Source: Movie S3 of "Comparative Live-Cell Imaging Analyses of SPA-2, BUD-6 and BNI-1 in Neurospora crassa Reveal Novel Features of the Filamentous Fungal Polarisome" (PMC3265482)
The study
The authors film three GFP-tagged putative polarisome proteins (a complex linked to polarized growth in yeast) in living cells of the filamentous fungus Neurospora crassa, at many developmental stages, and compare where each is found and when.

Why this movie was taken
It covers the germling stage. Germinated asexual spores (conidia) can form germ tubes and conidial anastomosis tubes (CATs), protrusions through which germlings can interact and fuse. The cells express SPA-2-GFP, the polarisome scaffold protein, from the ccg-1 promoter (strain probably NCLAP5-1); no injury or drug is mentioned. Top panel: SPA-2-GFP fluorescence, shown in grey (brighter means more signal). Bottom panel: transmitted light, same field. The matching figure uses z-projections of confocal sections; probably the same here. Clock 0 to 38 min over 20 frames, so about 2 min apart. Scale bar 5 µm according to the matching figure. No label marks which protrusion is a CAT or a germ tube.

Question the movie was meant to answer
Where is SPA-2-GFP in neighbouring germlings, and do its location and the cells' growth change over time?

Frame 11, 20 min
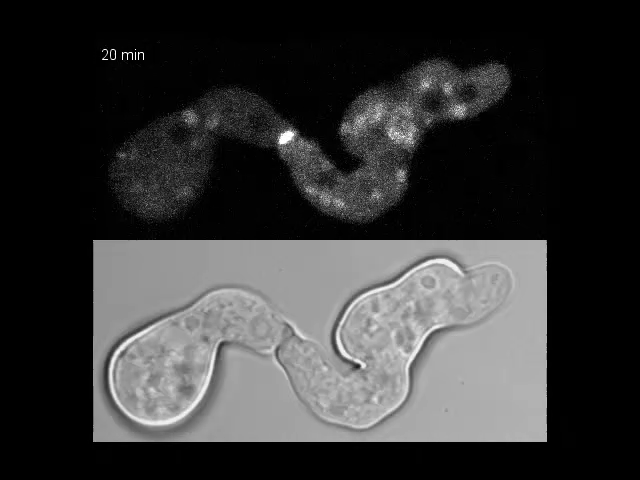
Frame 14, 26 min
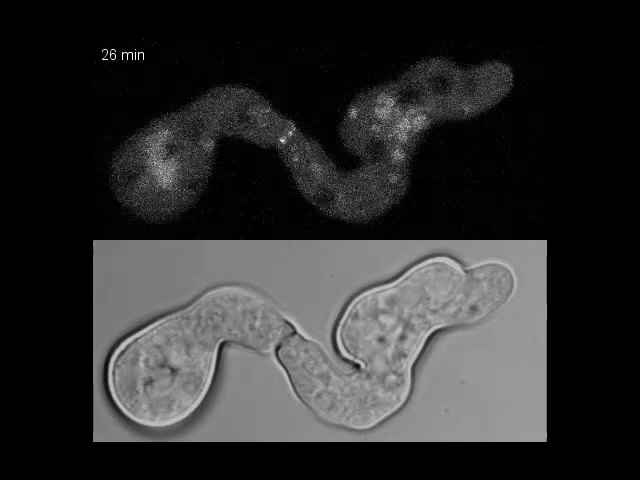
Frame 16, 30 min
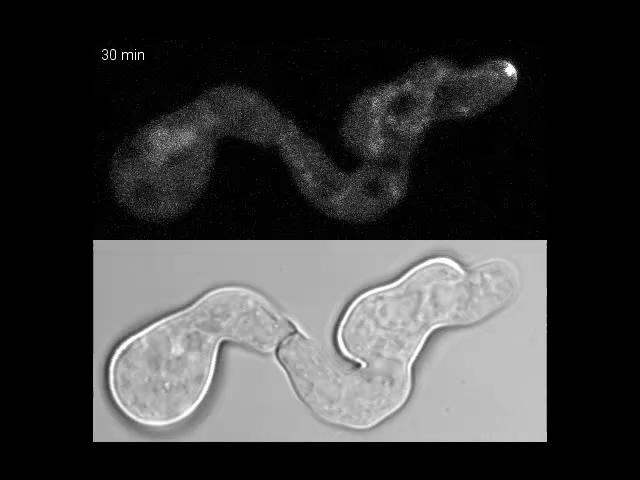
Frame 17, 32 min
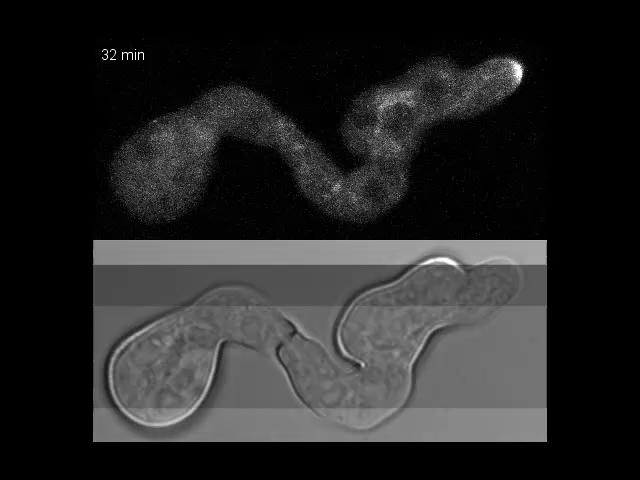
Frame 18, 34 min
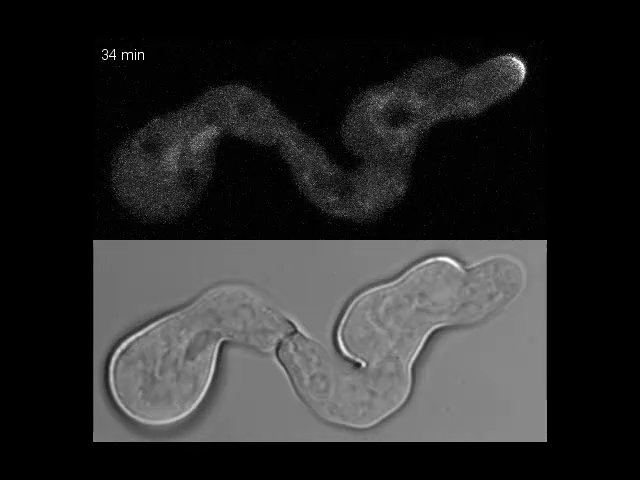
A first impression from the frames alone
The polarisome leaves the contact as the cytoplasms equalise, and a cap then forms at a dormant far tip. Seen: the junction SPA-2 bar thins at 22 min, is a broken line at 24, two weak spots at 26 and faint dots at 28, when a thin crescent first appears at the far apex of the right germling. By 30 min the junction is empty and the far cap is compact and bright. Measurable tip advance follows. Known: polarity sites in yeast and other fungi can compete for shared components. Inference: pore opening may end polarity at the contact and free a limited SPA-2 pool for the next site, so fusion completion would act as a switch back to vegetative tip growth. Independent shut-off and start-up with coincident timing is equally possible.

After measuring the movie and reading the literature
After two germlings fuse, the idle tip restarts
In the one pair filmed, a growth-organising protein fades from where two young Neurospora cells have fused and a few minutes later caps the far, nearly stalled tip of one cell, which then grows; the source paper already describes this for the same pair.

What cannot be tested comes first: this is one pair (1 of 1), with no unfused or non-fusing control, so the cause of the far cap is open.

Two Neurospora germlings home towards each other, touch and fuse. The first reader saw the polarity scaffold SPA-2 leave the contact and then cap the far end of the right germling. That sequence is confirmed. Junction signal falls from 50.5k at 20 min to 13.3k at 24, 3.1k at 28 and 1.0k at 30, passing through a broken line and two spots. The far apex stays near 1.3 times the shaft for 26 min, then reaches 3.2 at 28 and 5.2 at 30 min. Its tip creeps at 0.02-0.05 um/min early and advances at about 0.2 um/min over 28-38 min, in fluorescence and transmitted light alike. Transmitted light barely moves at 26-28 min, so growth probably follows the cap by up to 4 min. The body brightness ratio jumps from 0.56 to 0.79 at 20-22 min and exceeds 0.9 by 24; the cap therefore follows mixing by about 4-8 min. Focus does not explain a cap lasting six frames over a growing tip, and the repeated images (5=6, 7=8) lie earlier.

The mechanism is undecided. A limited SPA-2 pool is not favoured: much of the junction signal is gone before a cap appears, cytoplasmic SPA-2 is visible throughout, and the tagged protein comes from a ccg-1 construct. But the budget is weak, because both sites are clipped and brightness jumps at 16-20 min. Movie S2 is ambiguous: other BUD-6 clusters coexist with the contact yet weaken, as competition or bleaching would predict. The paper's scheme draws germ-tube and CAT caps together. A signalling switch fits as well, and independent timing is about as likely as any causal link. Of three other movies opened, none can show the far-tip event; S8 repeats only the loss at the contact, for BUD-6.

The event is already published. The text and the legends of Fig 2C and Movie S3 state that germ tube growth arrested during fusion and that, once cytoplasmic continuity was established, a new SPA-2 cluster formed at the germ tube tip and growth resumed; Fig 2C-D show these same cells. The movie itself starts with the tip already nearly stalled, so it shows no arrest. A later study, opened in part, finds EOP-1 oscillating at all growing tips after fusion. Only the numbers and the lag are added here.

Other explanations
1. Signalling shutdown releases the germ tube (about 30%). Fits the lag; no signalling readout.
2. Limited SPA-2 pool freed from the contact (about 10%). For: opposite signals; yeast precedent. In S2 two other bright BUD-6 clusters weaken (42k to 16k, 38k to 13k) while the contact stays bright, which competition would predict, though bleaching would too, and whether they share a cell with the contact was not established. Against: measured junction excess is about 3.5% and cap about 1% of total signal, but both are clipped, so these are lower bounds and weak evidence; most junction signal was gone by 24-26 min without a cap; those S2 clusters still coexist with the contact; the paper's scheme draws germ-tube and CAT caps together; the construct is ccg-1-driven, in a strain whose listed genotype has no spa-2 deletion.
3. A scarcer shared regulator, or material or pressure from the partner (about 10% together). Unmeasured.
4. Independent timing (about 47%). One onset cannot exclude it.
5. Focus or display artefact (about 3%). The cap lasts six frames and transmitted light shows real growth.

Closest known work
Nearest: PMC3265482 (source; passages and figures opened). Same cells, event, order and reading. Left as new: only the numbers and the lag, from one pair.
PMC13075794 (passages opened): after germling fusion GFP-EOP-1 oscillates at all growing tips of the young network (n=9). Same: recruitment to tips after fusion. Differs: other protein, oscillation.
PMC3521734 (passages opened): GFP-MSS-4 at CAT tips, contact and expanding pore, 20 events; no far tip in passages read.
PMC8116050 (passages opened): competition or coexistence of yeast polarity sites; no fusion.
PMC4728132 (not opened, search snippet): competing Cdc42 clusters in yeast.
PMC3210136 (passages opened): CDC-42/RAC/CDC-24 at hyphal tips; no post-fusion switch in passages read.

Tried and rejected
Focus, drift or display artefact as the source of the cap: rejected. Tip advance simultaneous with the crescent: not upheld in transmitted light. Protein budget: not usable, because of clipping at both sites and the 16-20 min brightness jump. S10 left-hand cell (one tip spot fades as another protrusion appears) as a repeat: rejected, not shown fusing. Earlier use of S2 clusters as plain evidence against competition: withdrawn, since they weaken. First script failed and was rewritten.

